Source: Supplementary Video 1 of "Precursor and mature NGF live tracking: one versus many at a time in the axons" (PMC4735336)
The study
The authors attach one small dye to each monomer of purified human nerve growth factor (NGF) or its unprocessed precursor (proNGF), give them to living rat dorsal root ganglion neurons, and track the labelled vesicles in axons. The neurons grow in microfluidic devices with separate soma, channel and axon-tip compartments.

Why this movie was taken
It is the example for mature NGF; a companion movie shows proNGF. Fluo-NGF was given at 2 nM and filmed about 69 min later. Green spots are endosomes containing fluo-NGF; the axons themselves are not labelled. Wide-field epifluorescence at 37 °C, one panel, background subtracted. Scale bar 20 µm. The frame interval is not stated. The movie's caption does not say which compartment received the NGF or was filmed (probably axon tips and channels, respectively), nor which side the cell bodies are on.

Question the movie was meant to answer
Do NGF-containing vesicles move in the axons and, if so, in which direction and how steadily, and how bright are they?

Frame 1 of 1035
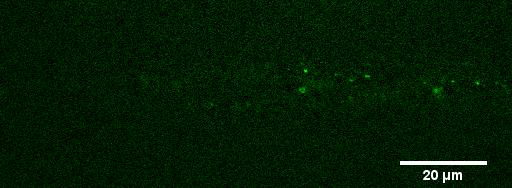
Sensory neurons of the dorsal root ganglion depend on NGF, a dimer captured at the axon tip. From other work, NGF binds the receptors TrkA and p75NTR and is taken up by endocytosis. Some of the resulting endosomes keep TrkA signalling as dynein hauls them along microtubules, plus ends toward the tip, to the distant cell body (PMC6282995), where the signal supports survival and gene expression. Kinesins can pull the same organelles outward, so pauses and reversals are possible. With one dye per monomer, an NGF dimer carries at most two dyes, so an endosome's brightness roughly reports its NGF load. The experiment asks whether this cargo moves, which way and how steadily.

About 69 min after NGF was given, the axons already hold internalised NGF: around ten sparse puncta lie in a loose band along the unlabelled axons, probably in several neighbouring fibres. Most are compact and stand well clear of the noise, and the brightest is about three times the faintest, so NGF load or focus differs between endosomes; without a single-dye reference the frame cannot say how many dimers each holds. Two broader, hazier patches could be clustered endosomes, larger late compartments, NGF stuck outside the axon, or vesicles out of focus. One punctum is stretched along the axon's direction, perhaps two adjacent endosomes or one moving during exposure. A single frame cannot show transport, and which way leads to the soma is unknown.

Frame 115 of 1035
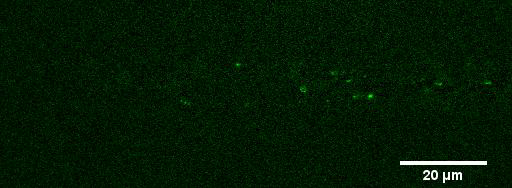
The axons are carrying NGF along their length, overwhelmingly toward the same end. That shared direction fits dynein pulling toward microtubule minus ends, and so probably toward the cell bodies, although their position is not given. The endosomes easiest to follow advance about 15-23 µm, apparently along neighbouring fibres, while others enter from the opposite end. Late in the interval two dim endosomes probably go the other way, one by about 3 µm in the upper fibre and one by about 2 µm in the lower, so kinesin may briefly win.

The rate is uneven: the leading upper endosome covers about 4 µm in some 19-frame stretches and under 1 µm in others. It probably slows when motors detach or meet an obstacle, then resumes the same way. Without the frame interval, this gives no speed.

One of the two hazy patches also travels, becoming compact and bright late on, so it was not NGF stuck outside. It most likely came into focus, so its brightening need not mean added NGF. The other, now ring-like, stays put about 3 µm or more from the two main cargo paths. It could be adherent NGF, clustered endosomes or a stalled larger compartment in a neurite without visible traffic.

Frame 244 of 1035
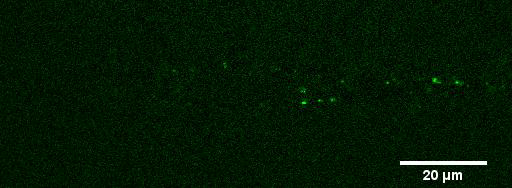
NGF cargo keeps flowing toward the same end of the axons, and faster endosomes pass slower ones. A bright one enters from the probable axon-tip side and advances about 17 µm, followed by a train of dimmer ones. It covers roughly 4-6 µm per 21-22 frames at first, then about 2 µm. Just ahead of it, an earlier endosome stops near frame 151, backs up about 1.6 µm in some 10 frames and is then overtaken, so dynein dominates but kinesin or a strained tether can briefly pull cargo back. Late in the interval the bright cargo is clumped; overlapping endosomes could explain its brightness as well as a larger NGF load.

In a lower fibre the leading endosome creeps and almost halts, while a brighter follower stalls mid-interval, resumes, runs through its position near frame 222 and takes the lead. Their brightness before and after favours passing over a swap of identity. Both lie on one narrow path, so one axon or a tight bundle probably offers more than one track. The leader stays put as the follower moves on, which suggests local obstacles or motor detachment rather than a neuron-wide change.

The ring-like patch has not moved, and another endosome passes beside it, probably in a neighbouring axon. That axon's transport is working, but whether the patch is stalled cargo or adherent NGF remains open.

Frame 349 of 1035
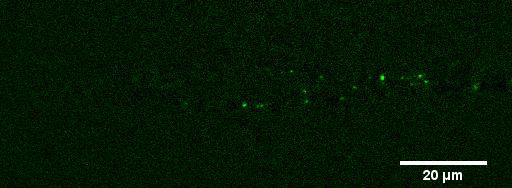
Dynein probably still dominates, since every endosome I can follow gains ground the same way overall, but one clearly turns back for a while. The bright upper endosome advances about 12 µm and the leader in the lower fibre about 14 µm. Both move unevenly; the upper one gains about 4 µm in one 18-frame stretch and under 1 µm in the next.

Neighbours start and stop independently. In the lower fibre a stalled endosome is passed near frame 263 by the one behind, without being dislodged. It sets off about 30 frames later, runs some 4 µm, then moves steadily back about 2 µm over frames 319-347 before turning again. A return this gradual suggests kinesin pull more than a sudden loss of grip. In the upper band another endosome nearly stops from mid-interval, while the bright one ahead keeps going. A clustered group entering from the probable tip side spreads out as its leader outruns a hazier companion and catches up with the stalled one. This favours separate motor teams meeting local obstacles.

The earlier bright clump was partly overlap, because a dimmer endosome drops behind it. The remaining punctum is still the brightest, so it may carry more NGF or sit in better focus. The ring-like patch has not moved.

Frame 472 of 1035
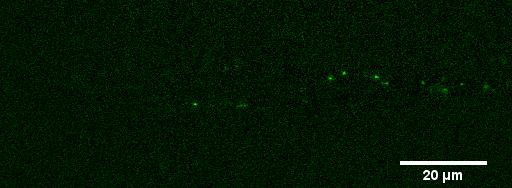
NGF cargo still moves mostly toward the same end, but one endosome, perhaps a close pair, now makes a sustained run the other way. It had entered with the clustered group and advanced to a stop near frame 450; it then travels about 5 µm back toward the probable tip in some 20 frames and is still heading outward. That is as fast as ordinary inward movement here, so kinesin has probably taken over from dynein. It slides past a bright endosome about 1 µm to its side, so the two probably use separate microtubules or neighbouring axons.

Overtaking also continues. The endosome behind the bright upper one advances steadily, about 3-5 µm per 20-21 frames and 22 µm in all, while the bright one covers only about 9 µm. They come side by side, then the follower leads by about 3 µm.

A third endosome stalls, drifts back by 1-2 µm and later moves on. The lower leader jerks back about 1-2 µm near frame 361 and leaves nothing at its former place, so it really slipped; a jerk this quick fits loss of grip or tether recoil.

The bright endosome now roughly matches its neighbours; lost overlap, defocus or bleaching could explain this, so its earlier brightness was an unreliable measure of NGF load.

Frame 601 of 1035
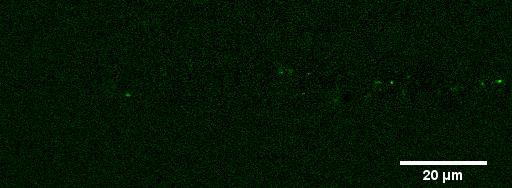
Traffic becomes more bidirectional and stop-and-go, although net movement still favours the same end. The endosome already heading outward gains nearly another 3 µm, about 7 µm in all, before turning near frame 503, coming back 2 µm and stalling. Closer to the probable tip, a dim one stops near frame 480, runs about 5 µm outward by frame 521, returns about 2 µm and then probably goes out nearly 4 µm again before resuming. These repeated turns look like opposing motor teams exchanging control, with kinesin winning for tens of frames.

In the lower fibre, the leader slows from about 4 µm to 0.5 µm per 22 frames while its follower closes from behind. They then appear as one bright spot, which moves further inward. They may overlap, or one may have left focus; fusion cannot be shown. The upper pair also bunches as the front endosome slows, so I cannot tell which leads, and all three there dim, probably through bleaching or defocus.

The endosome that turned back waits about 4 µm ahead of another on the same strand, both nearly still for some 40-50 frames. The rear one creeps off gradually from about frame 545 and the front one goes abruptly near frame 565, so a shared release is doubtful. A brighter endosome enters behind them, so supply continues.

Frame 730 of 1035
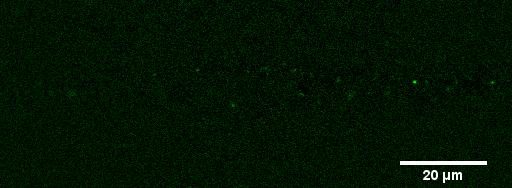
Traffic is almost entirely inward again: I find no reversal of more than about 1 µm in this interval. The bright endosome that entered last advances about 19 µm in 129 frames, gaining 2-5 µm per 21-22 frames without a visible stall. It catches a dimmer endosome about 4 µm ahead, overlaps it, and then leads by nearly 3 µm. This looks like overtaking, probably on separate microtubules or in neighbouring axons, although identities could have swapped during overlap. The two separate again, so the broad bright spot was overlap rather than fusion. Another endosome enters behind them.

Pace still differs locally. In a lower fibre, one endosome slows from about 5 to 1 µm per step, and a hazier one farther back runs about 10 µm before almost stopping late on. Meanwhile one in the upper band covers about 19 µm and its follower pauses mid-interval, then resumes. This again favours local control of motors over a neuron-wide change. A faint punctum between these paths is most likely the faded remnant of the ring-like patch, still within about 1 µm of its old place and still without traffic.

The foremost lower spot comes apart into two from about frame 650, and by frame 730 they lie nearly 6 µm apart. The single bright spot seen before was therefore two endosomes overlapping, not fusion. Both turn faint, through defocus or bleaching; NGF loss cannot be inferred.

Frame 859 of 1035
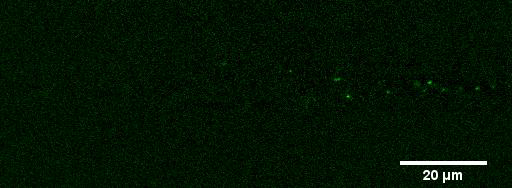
Stalling now shapes the traffic more than before: NGF cargo keeps entering from the probable tip side, but much of it pauses there. The stretch toward the probable soma end is nearly empty, because earlier endosomes have left, bleached or gone out of focus while few replaced them.

The bright endosome creeps about 1 µm in 43 frames, then runs about 17 µm in the next 86, at 3-6 µm per 21-22 frames. It turns hazy mid-run and compact again later, so defocus probably explains its dimming. Dynein probably re-engaged or the cargo cleared an obstacle.

In a lower fibre, the endosome that ran in before this interval and slowed now stays within about 1 µm throughout, so it is halted cargo rather than NGF stuck outside. Another endosome runs through its position near frame 817 and continues, although the two could have swapped roles, so the fibre is not blocked. A slower one gains a steady 1.5 µm per step nearby.

The next bright cargo proves to be two overlapping endosomes. From about frame 845 the brighter one pulls away from a hazy companion and travels 2-3 µm back toward the probable tip, faster and faster, while the hazy one stays. No newcomer explains the spot, so this is a real reversal, probably kinesin taking over, and it is still under way.

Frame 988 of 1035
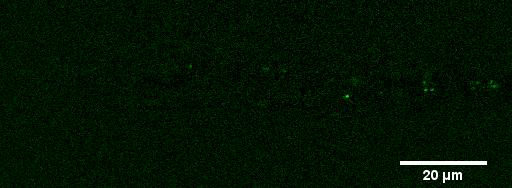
NGF cargo reverses, stalls and escapes within a few micrometres. The bright endosome that had turned back keeps going outward another 2-3 µm, about 5 µm in all, until frame 875, then turns and runs 4 µm inward by frame 891. There it stops and stays within 0.5 µm to the end of the interval. Dynein therefore regained control without holding it, as if opposing motors or a local tether trapped the organelle. Other endosomes pass beside it, so the release or capture is local.

Its former companion, a hazy endosome, scarcely moves for about 60 frames, then travels roughly 13-15 µm in 65, gaining pace from about 3 to 5 µm per step.

A brighter endosome behind them advances about 12 µm overall, but halts and slips back about 1 µm near frames 915-935. It appears as two dimmer spots at the end because a faster follower has caught up with it.

In the lower fibre, the halted bright punctum still occupies the same place within about 1 µm. Others run up to it, one arriving at the very end, which suggests a persistent holding site, although occupants could have exchanged. The foremost endosome slows after about 6 µm, while further NGF cargo enters from the probable tip side.

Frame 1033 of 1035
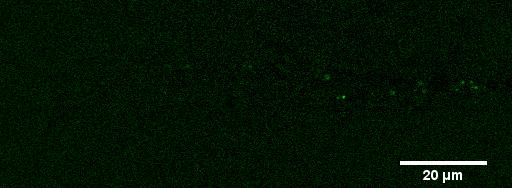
Transport stays net one-way but stop-and-go, with a last clear reversal as the movie ends. Where a faster endosome had caught the bright one, the overlapping pair comes apart from about frame 1009: one runs about 4 µm inward while the other moves about 2.5 µm toward the probable tip. Two NGF endosomes leaving the same spot in opposite directions point to motors on each organelle, not to axon-wide drift.

A hazy endosome above the lower fibre runs about 3 µm, halts for about 15 frames, then runs another 3 µm the same way, as if its motors disengaged and re-engaged. Farther toward the probable soma end, another barely moves for about 23 frames, then advances 4 µm, while the foremost stays within about 1 µm.

At the holding site in the lower fibre, the dimmer endosome that had run in from behind passes the bright punctum and stops about 2 µm beyond it. The bright one then shifts about 1 µm toward it. The site therefore slows NGF cargo without sealing the path.

Overall, endosomes gain ground in one direction despite pauses and outward excursions of a few micrometres. Their brightness varies about threefold among those I can follow, but overlap, focus and bleaching prevent counting dimers.

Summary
Sensory neurons take up NGF, probably at their axon tips here, and sort it into endosomes. From other work, dynein hauls these along microtubules to the cell body (PMC6282995), where TrkA signalling supports survival. Times are frame numbers because the interval is not stated.

At frame 1, about 69 min after NGF was given, the axons already held around ten sparse NGF endosomes. From then on nearly all moved toward the same end, and new ones kept entering from the opposite end, mainly along a lower and an upper path. Individual endosomes covered about 10-23 µm between notes, alternating runs with near-stops. Faster ones passed slower ones from about frame 170 onward. Some turned back for a while: by 1-3 µm in frames 80-350, then by about 7 µm (frames 450-503) and 5 µm (483-521), when traffic was most bidirectional. Movement was almost purely inward again in frames 601-730. From about frame 730 pauses grew commoner, one endosome stayed at a holding site in the lower fibre, another reversed about 5 µm (frames 845-875), and a pair split in opposite directions at the end. Dynein probably dominated, with kinesin intermittently taking over.

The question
NGF vesicles clearly move, and their net direction is the same throughout: about 98 of 132 track pieces gained more than 2 µm that way and one the other way, that one a fragment of a reversal. Steadiness is mixed. In 10-frame steps, about 65% went with the main flow, 29% were pauses and 6% went against it, rising to about 14% in frames 472-601. Reversals of up to 7 µm were real but temporary. In other work on these neurons, endosomes carrying the related BDNF also went almost always toward the soma and rarely reversed (PMC9008462). The movie does not prove that the direction is retrograde, because the soma side is not given, and it yields no speed. Brightness is answered only partly: the tracked endosomes span about threefold, and overlap, focus, bleaching and the lack of a single-dye reference prevent counting dimers. The companion proNGF movie shows far fewer traceable endosomes, mostly moving one way with brief reversals, but its noise differs, and axon number and exposure may too, so brightness cannot be compared directly.

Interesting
1. Some endosomes make sustained outward runs, at a pace like their inward movement, then turn again (frames 450-521 and 845-891). Kinesin on the same organelle is the likeliest cause; a tether recoil would be quicker and shorter, like the jerk near frame 361. I am sure of the reversals, not of the motor. Two-colour imaging of NGF with kinesin or dynein subunits, and acute inhibition of each, would test this.

2. Endosomes pass one another, even on the single narrow path of the lower fibre (near frames 222 and 263). Separate microtubules could let NGF signals bypass stalled cargo. I am fairly sure they pass, but not that they share an axon. Sparse axon labelling, two-colour NGF and super-resolved microtubules would test this.

3. One endosome ran over 20 µm along the lower fibre (frames 545-730), then stayed put to the end while others ran up to it or passed it (near frames 817 and 993). Having been carried in, it is not adherent NGF; since others seem to pass, the site is not a full block. It could be docked, or waiting at a microtubule end or a mitochondrion. The ring-like patch differs: it never moved more than about 1 µm, lay off both paths and faded, so it may be adherent NGF. Co-imaging mitochondria and microtubules, plus an acid wash to remove surface NGF, would help.

